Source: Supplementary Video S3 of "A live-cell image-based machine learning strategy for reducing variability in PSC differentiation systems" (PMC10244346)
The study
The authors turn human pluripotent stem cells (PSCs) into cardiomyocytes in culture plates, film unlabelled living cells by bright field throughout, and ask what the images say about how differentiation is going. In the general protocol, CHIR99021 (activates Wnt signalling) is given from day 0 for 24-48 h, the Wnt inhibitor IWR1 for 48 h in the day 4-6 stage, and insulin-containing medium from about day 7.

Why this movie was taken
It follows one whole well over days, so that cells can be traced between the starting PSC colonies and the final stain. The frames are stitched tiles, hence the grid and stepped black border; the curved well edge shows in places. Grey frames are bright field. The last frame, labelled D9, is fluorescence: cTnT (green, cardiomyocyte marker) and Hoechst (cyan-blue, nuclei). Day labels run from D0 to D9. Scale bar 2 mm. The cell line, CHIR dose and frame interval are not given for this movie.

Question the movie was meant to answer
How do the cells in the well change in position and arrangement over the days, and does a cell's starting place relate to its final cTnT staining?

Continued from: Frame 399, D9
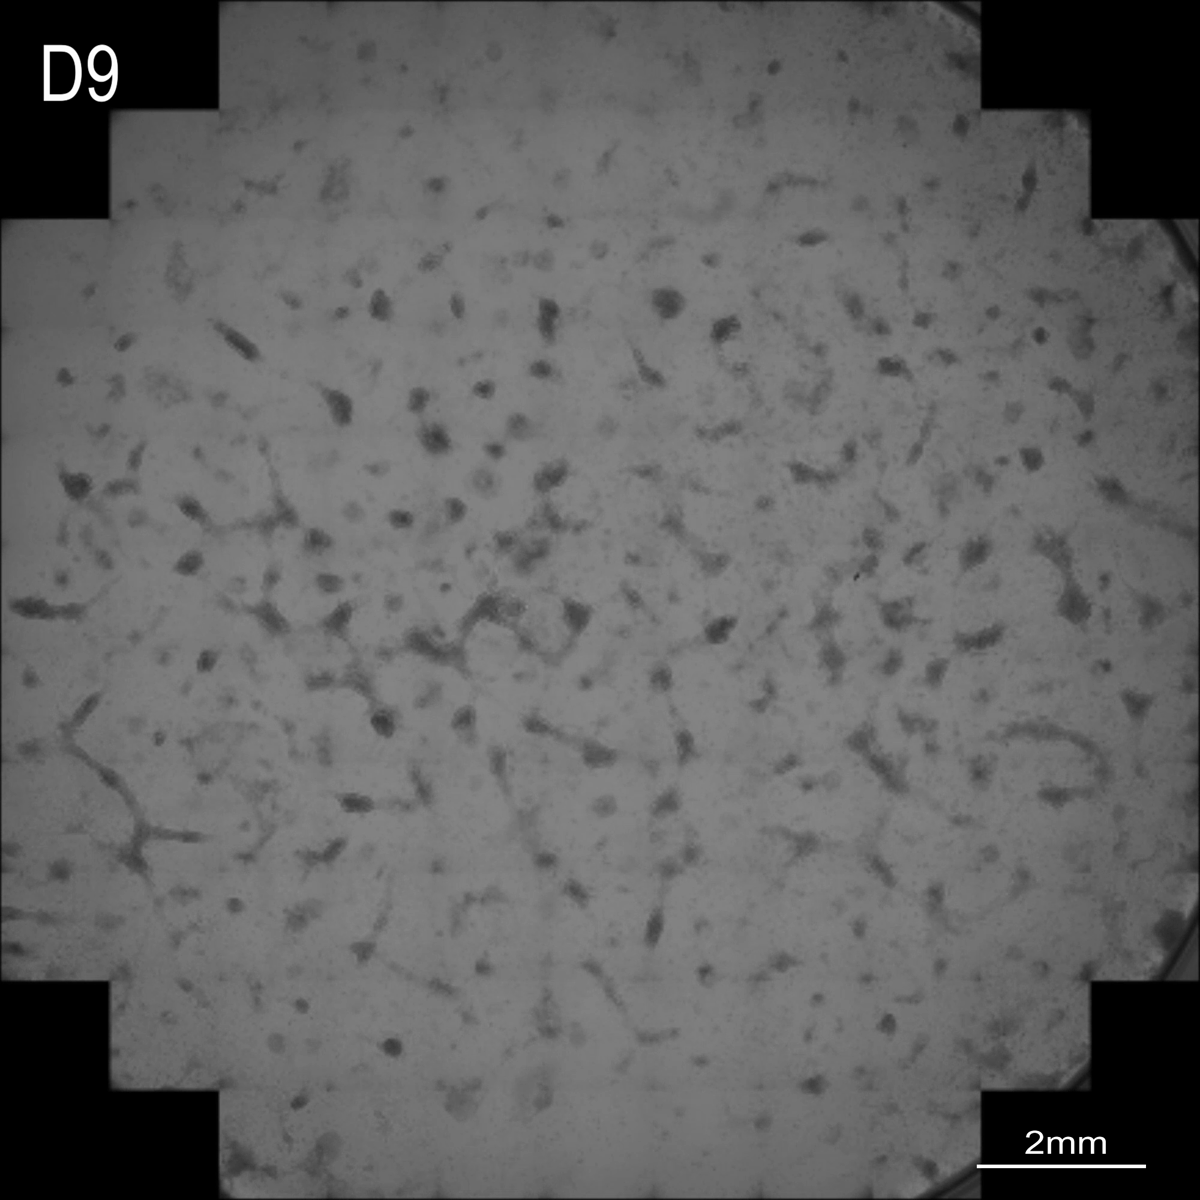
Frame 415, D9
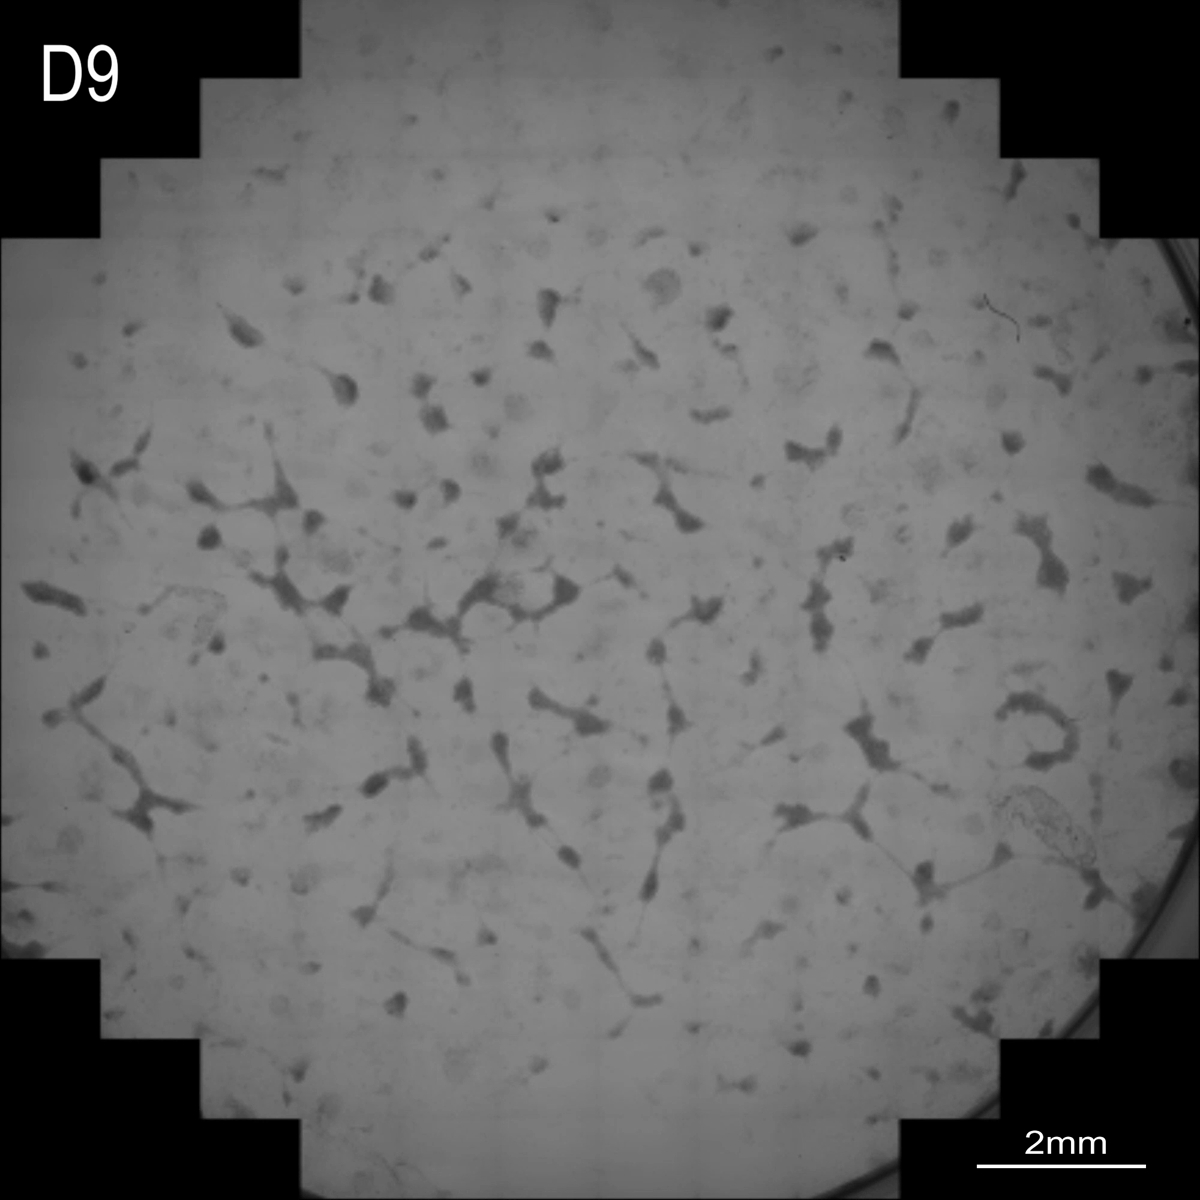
The tissue stands out as compact, smooth-edged clumps and strands joined by thin, straight threads, after one abrupt step at the start of the interval. Loose granules and many faint round clumps vanish in that step, so a wash probably removed dead or weakly held cells. After it the frames do not differ, so this is one image held on screen, probably of the well around fixation for the cTnT stain, and its stillness says nothing about living tissue.

The persisting structures match earlier ones: the central arches, the branched lower-left strand and the bowed band at right, now a crisp crescent. Taut threads and concave margins support tension between clumps, and some strands may have tightened during an unrecorded pause. The new tiling and focus explain much of the sharpening, and the slightly closer spacing across the well, about 3%, should not be read as contraction.

The clump above centre is now a pale disc, perhaps a remnant of lost cells, so its darkening last time did not prove firm attachment. Crumpled, lacy outlines at lower right and left of centre may be peeled layer or residue. Fate remains unread.

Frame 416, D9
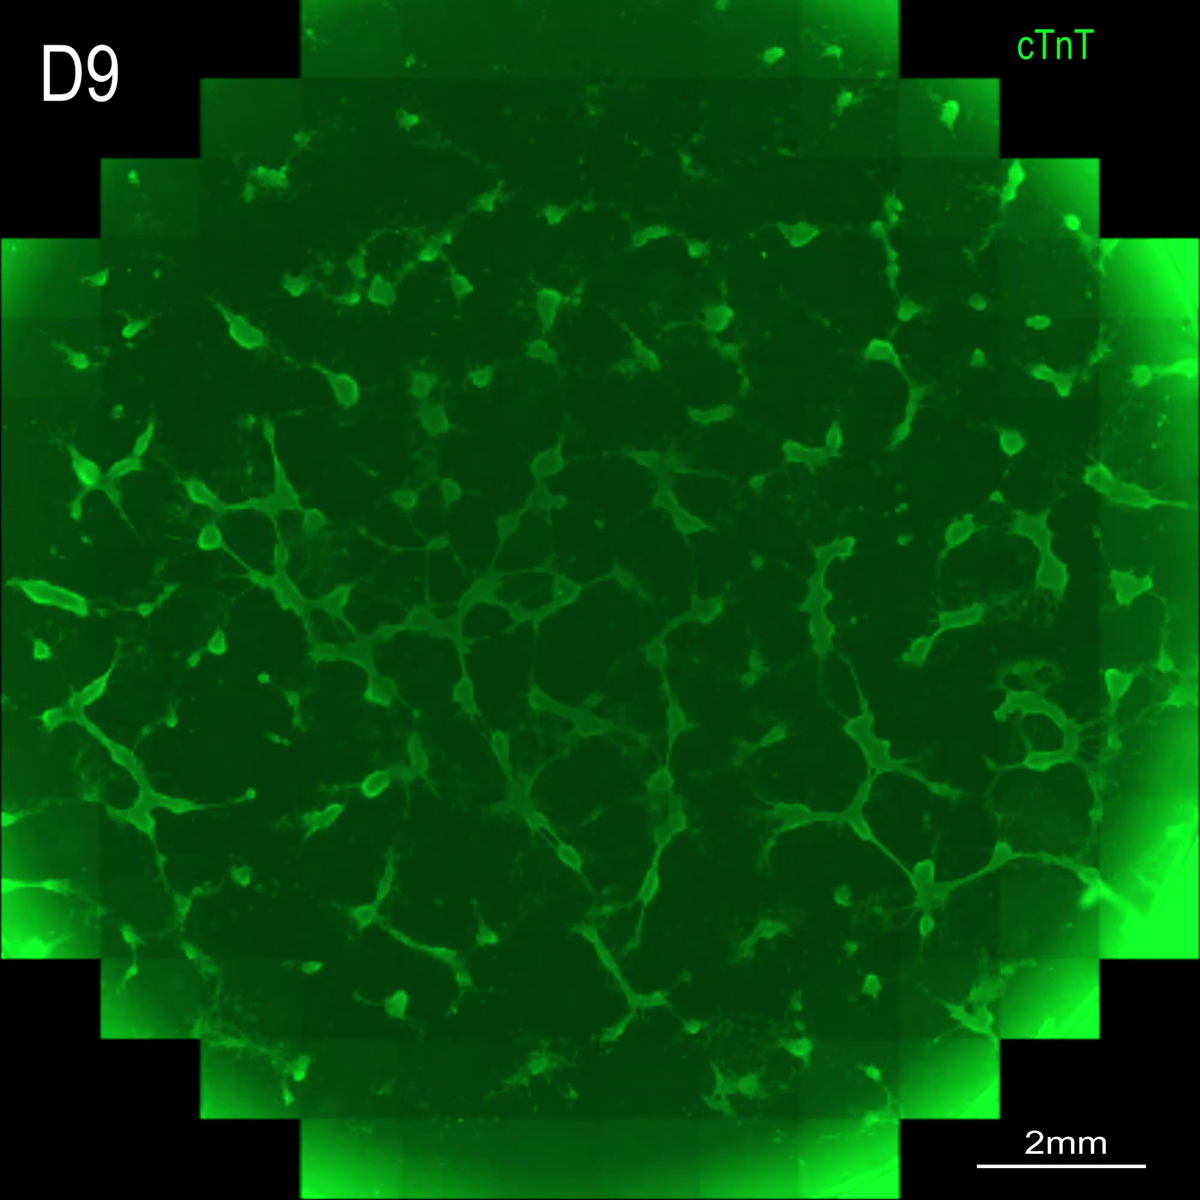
The thick clumps and strands now prove to contain cardiomyocytes: cTnT, the troponin subunit that anchors the troponin complex to thin filaments, marks almost every dense structure of the previous frame, in the same place. The central arches, the branched lower-left strand and the crescent at right are all positive, which settles my doubt that they might be wholly non-cardiac aggregates. The exact match also favours my guess that the cells were already fixed.

cTnT also reveals fine links and a fringe of threads beside the crescent that bright field barely showed, so the cardiac network is more connected than it looked. Brighter clump margins could be aligned cells or poor antibody penetration; the glare at the well wall is probably background. The pale disc above centre and the lacy outline at lower right lack clear signal, as does most floor between strands.

The cTnT pattern follows the D1 colony map. Away from the well margin, cTnT covers about 43% of the sites that were gaps between colonies, but under 8% of ground more than 0.2 mm inside the colonies. Cardiomyocytes thus end up mainly where cells spread off colony margins, while former colony interiors are mostly negative. In other human PSC colonies under CHIR, Brachyury appears first at colony edges (PMC13108843), so an early edge response may contribute, but individual cells were not traced.

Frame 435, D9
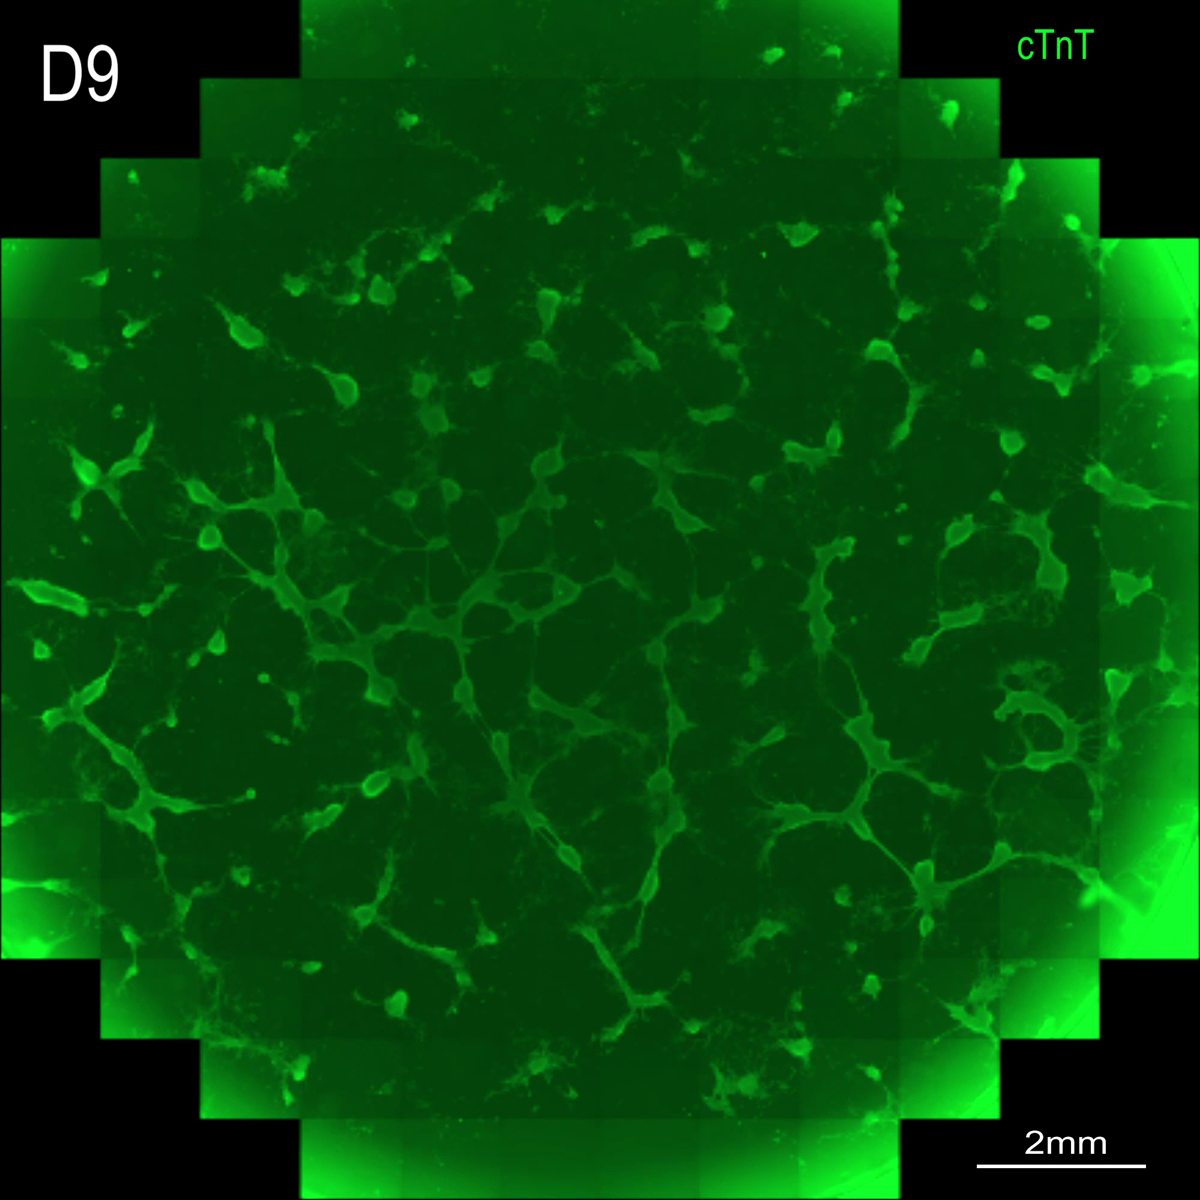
The tissue does not change: every cTnT-positive clump, strand and thread keeps its place and relative brightness. A standard intracellular cTnT stain is done on fixed, permeabilised cells, so this is almost certainly one endpoint image held on screen. Its stillness therefore says nothing about living cells, beating or network stability.

The cardiomyocytes' final arrangement remains a patchwork, with linked strands through the central and lower well and more separate clumps toward the top. The D1 gaps were likewise larger and more joined in the lower half and more isolated above, so the network's connectivity probably reflects how the spaces between colonies were joined. Contractile tissue gathering into cords would add to this, but one time point cannot show the tension. The signal shows that these structures contain cardiomyocytes, not that every cell in them is one. With only cTnT displayed and no nuclei visible, the dark areas could hold cTnT-negative cells or bare floor, so differentiation efficiency cannot be judged.

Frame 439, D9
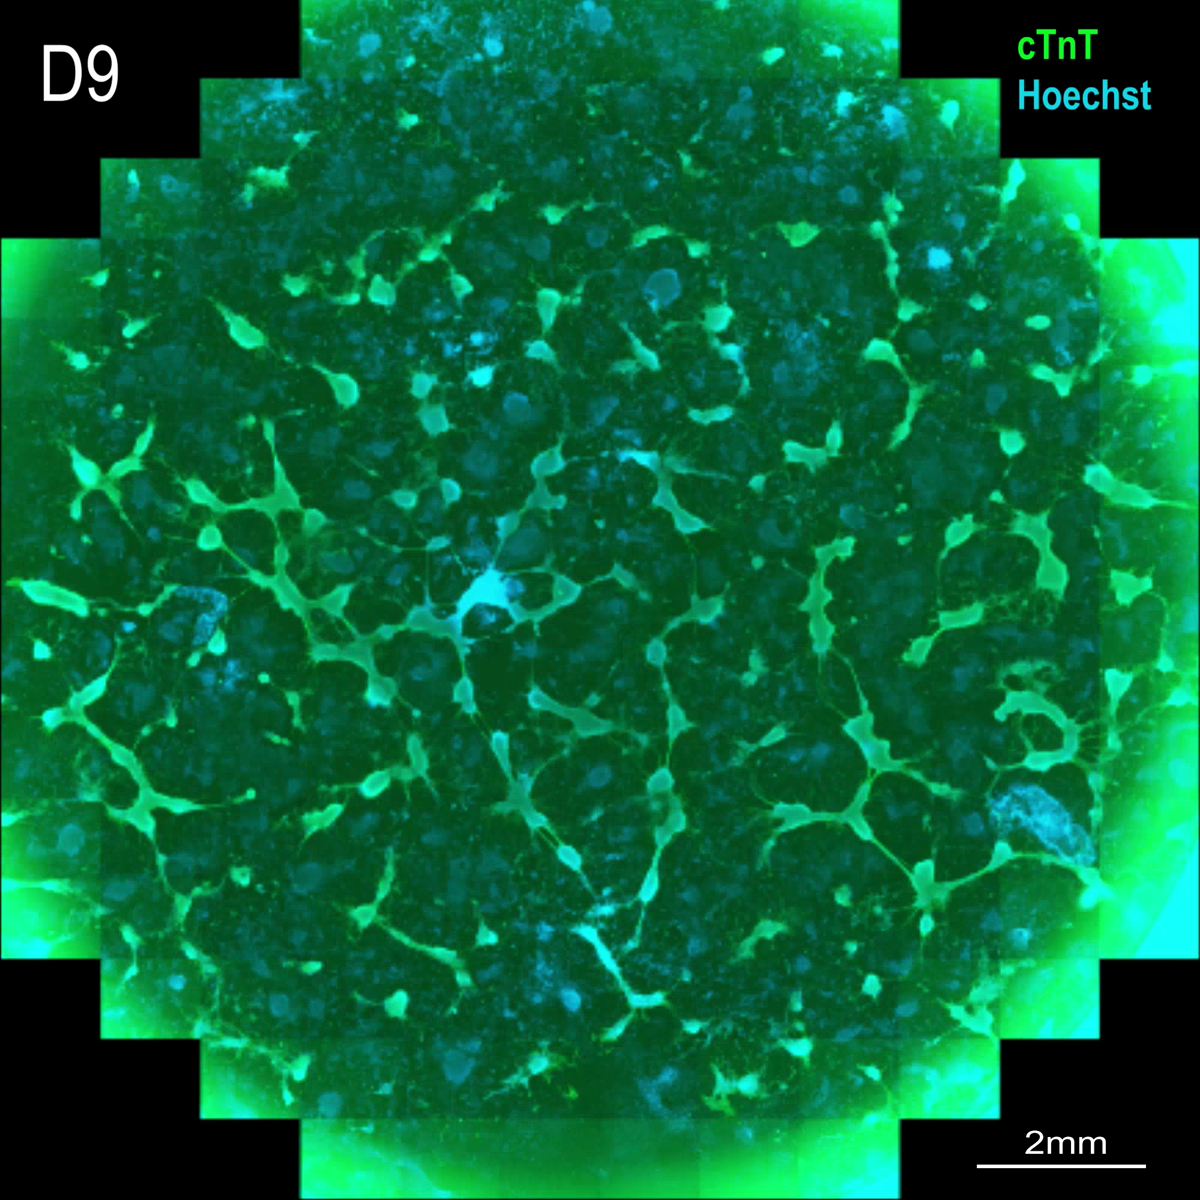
The tissue itself has not changed. Adding Hoechst shows that the cardiomyocyte network shares the well with many cells lacking clear cTnT. DNA signal lies within the cTnT-positive strands, as expected for nucleated tissue, but faint patches also fill much of the floor between them. Many of those areas, most of them former colony ground, are therefore probably occupied by cTnT-negative cells rather than bare, perhaps progenitors that have not matured or cells that took another fate. Individual nuclei are not resolved and out-of-focus signal adds haze, so the two populations cannot be counted.

The pale disc above centre contains DNA without clear cTnT, so my idea that it marked lost cells now looks wrong: it is more likely a non-cardiac cluster, and it lies outside the D1 gaps. The lacy bodies at lower right and left of centre are also rich in Hoechst, which supports folded or peeled cell layer, or dead cells, over acellular residue. The intense spot on the central arches may be crowded or condensed nuclei.

Fate is thus spatially patchy despite shared medium, and the patchiness follows the starting layout: former colony interiors survive as mostly cTnT-negative cells, while former gaps carry most of the broad cardiac strands. Dense packing in the interiors, or a different Wnt response there, could explain it, but nothing here reports either.

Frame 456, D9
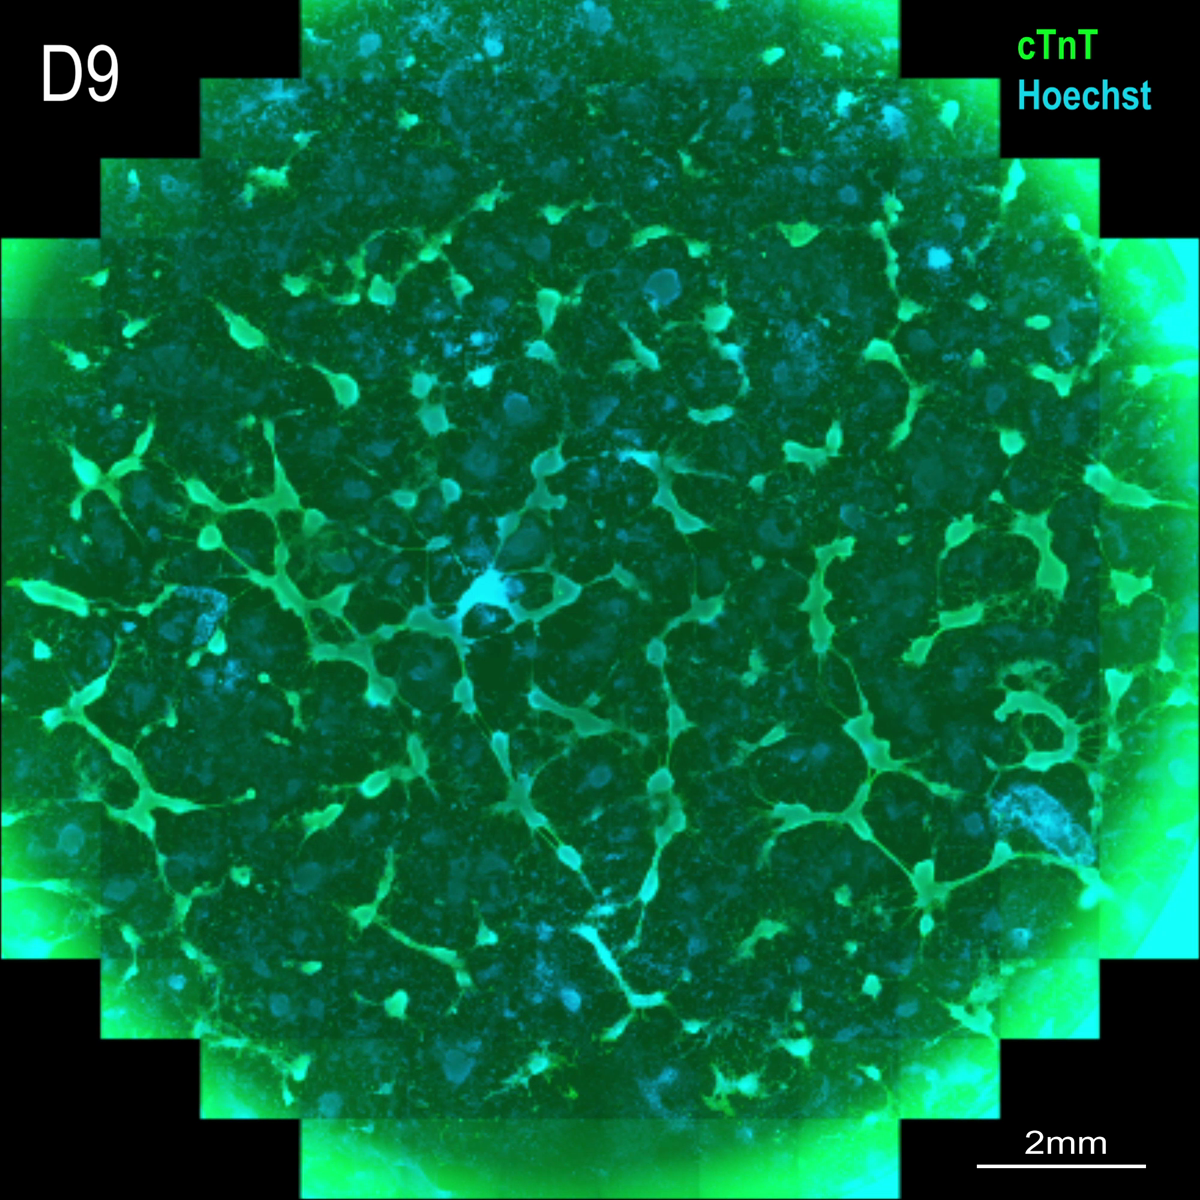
The tissue does not change: the cardiomyocyte strands, the cTnT-negative clusters and the Hoechst-rich lacy bodies all keep their places and relative signal, as expected for one endpoint image of a fixed well held on screen. The stillness adds nothing about living cells.

Taken together, the movie suggests that cells left colony margins and filled the gaps around D2, that crowded patches then built up on former colony ground through D3-D6, and that from D7 the strands that became cTnT-positive gathered mainly at the former gap sites. Final cardiac position is therefore related to the starting layout at tissue scale: about two thirds of the cTnT area away from the well margin lies in or within 0.1 mm of a D1 gap, twice the share expected by area. The landmarks survive the D2 and D6 steps once small plate shifts are allowed for. What remains a guess is lineage and cause. Cells from colony margins probably supplied the gaps, and an earlier Wnt response at edges, lower density or freedom to spread could each favour cardiac fate. Sparse labelling of margin and interior cells would separate these.

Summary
Human stem cells respond to timed Wnt activation and then inhibition by becoming mesoderm, cardiac progenitors and finally cardiomyocytes. In this well, the thin D0 layer resolved by D1 into a connected sheet with bare gaps between merged colonies; the colonies darkened and thickened while the gap floor stayed bright. During D2, in abrupt steps that probably include medium exchanges, loose cells went, colony margins dissolved and cells most likely spread into the gaps, leaving nearly continuous cover. From D3 to D6, dark patches built up and reshaped almost only on former colony ground. They faded in a step at D6 without losing their places. Through D7-D9 the relation reversed: cells gathered almost in place into clumps and strands, mainly at the former gap sites, and links between neighbours filled in. After a wash-like step at D9, most strands and many clumps stained for cTnT, so they contain cardiomyocytes. Hoechst showed many cTnT-negative cells between them. Local spreading, gathering and tension explain this better than long-distance migration, but individual cells were never resolved and beating cannot be judged.

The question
The movie answers it at tissue scale, not for single cells. Visible structures mostly stay where they appear and change by spreading, compacting and linking, and the whole pattern shifts by only about 0.1 mm at the D2 and D6 steps, as if the plate were reseated. Starting layout relates to final stain: away from the well margin, cTnT covers about 43% of the D1 gap sites but under 8% of ground more than 0.2 mm inside the colonies, in both halves of the well. About two thirds of the cTnT area lies in or within 0.1 mm of a gap, twice the share expected by area, so some cardiomyocytes form elsewhere. The likeliest reading is that cells from colony margins filled the gaps around D2 and later became cardiac, while former interiors stayed mostly cTnT-negative. A companion movie of another field agrees: its cTnT sheet lies largely over its D1 gaps. The movie does not trace which cells entered the gaps.

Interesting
First, colony margins may favour cardiac fate. In other human PSC colonies under CHIR, Brachyury appears first at colony edges and EMT follows at about 50-52 h (PMC13108843), close to when gap outlines dissolve here. An early edge response, lower density or room to spread could each do it. I am confident of the spatial link and only moderately sure that margin cells supply it. Photoconverting margin or interior cells at D1, with a Brachyury reporter, and seeding colonies of set size and spacing would test both.

Second, crowded D3-D6 patches on former colony ground are cTnT-positive less often than chance. Layered or over-dense cells may respond poorly to IWR1 or take another fate; loose and dying cells could also contribute. Confidence is moderate for the pattern, low for the cause. Sectioning with endoderm, fibroblast and pluripotency markers would show what these cells become, although poor antibody penetration must be excluded.

Third, cTnT-positive cells form concave strands joined by thin threads, more connected where the D1 gaps were joined and more separate toward the top, where gaps were isolated. Gap geometry may set the layout and contractile tension draw it into cords. I am moderately sure of both. Blebbistatin from D7 and laser cuts would test tension; patterned gaps would test geometry.

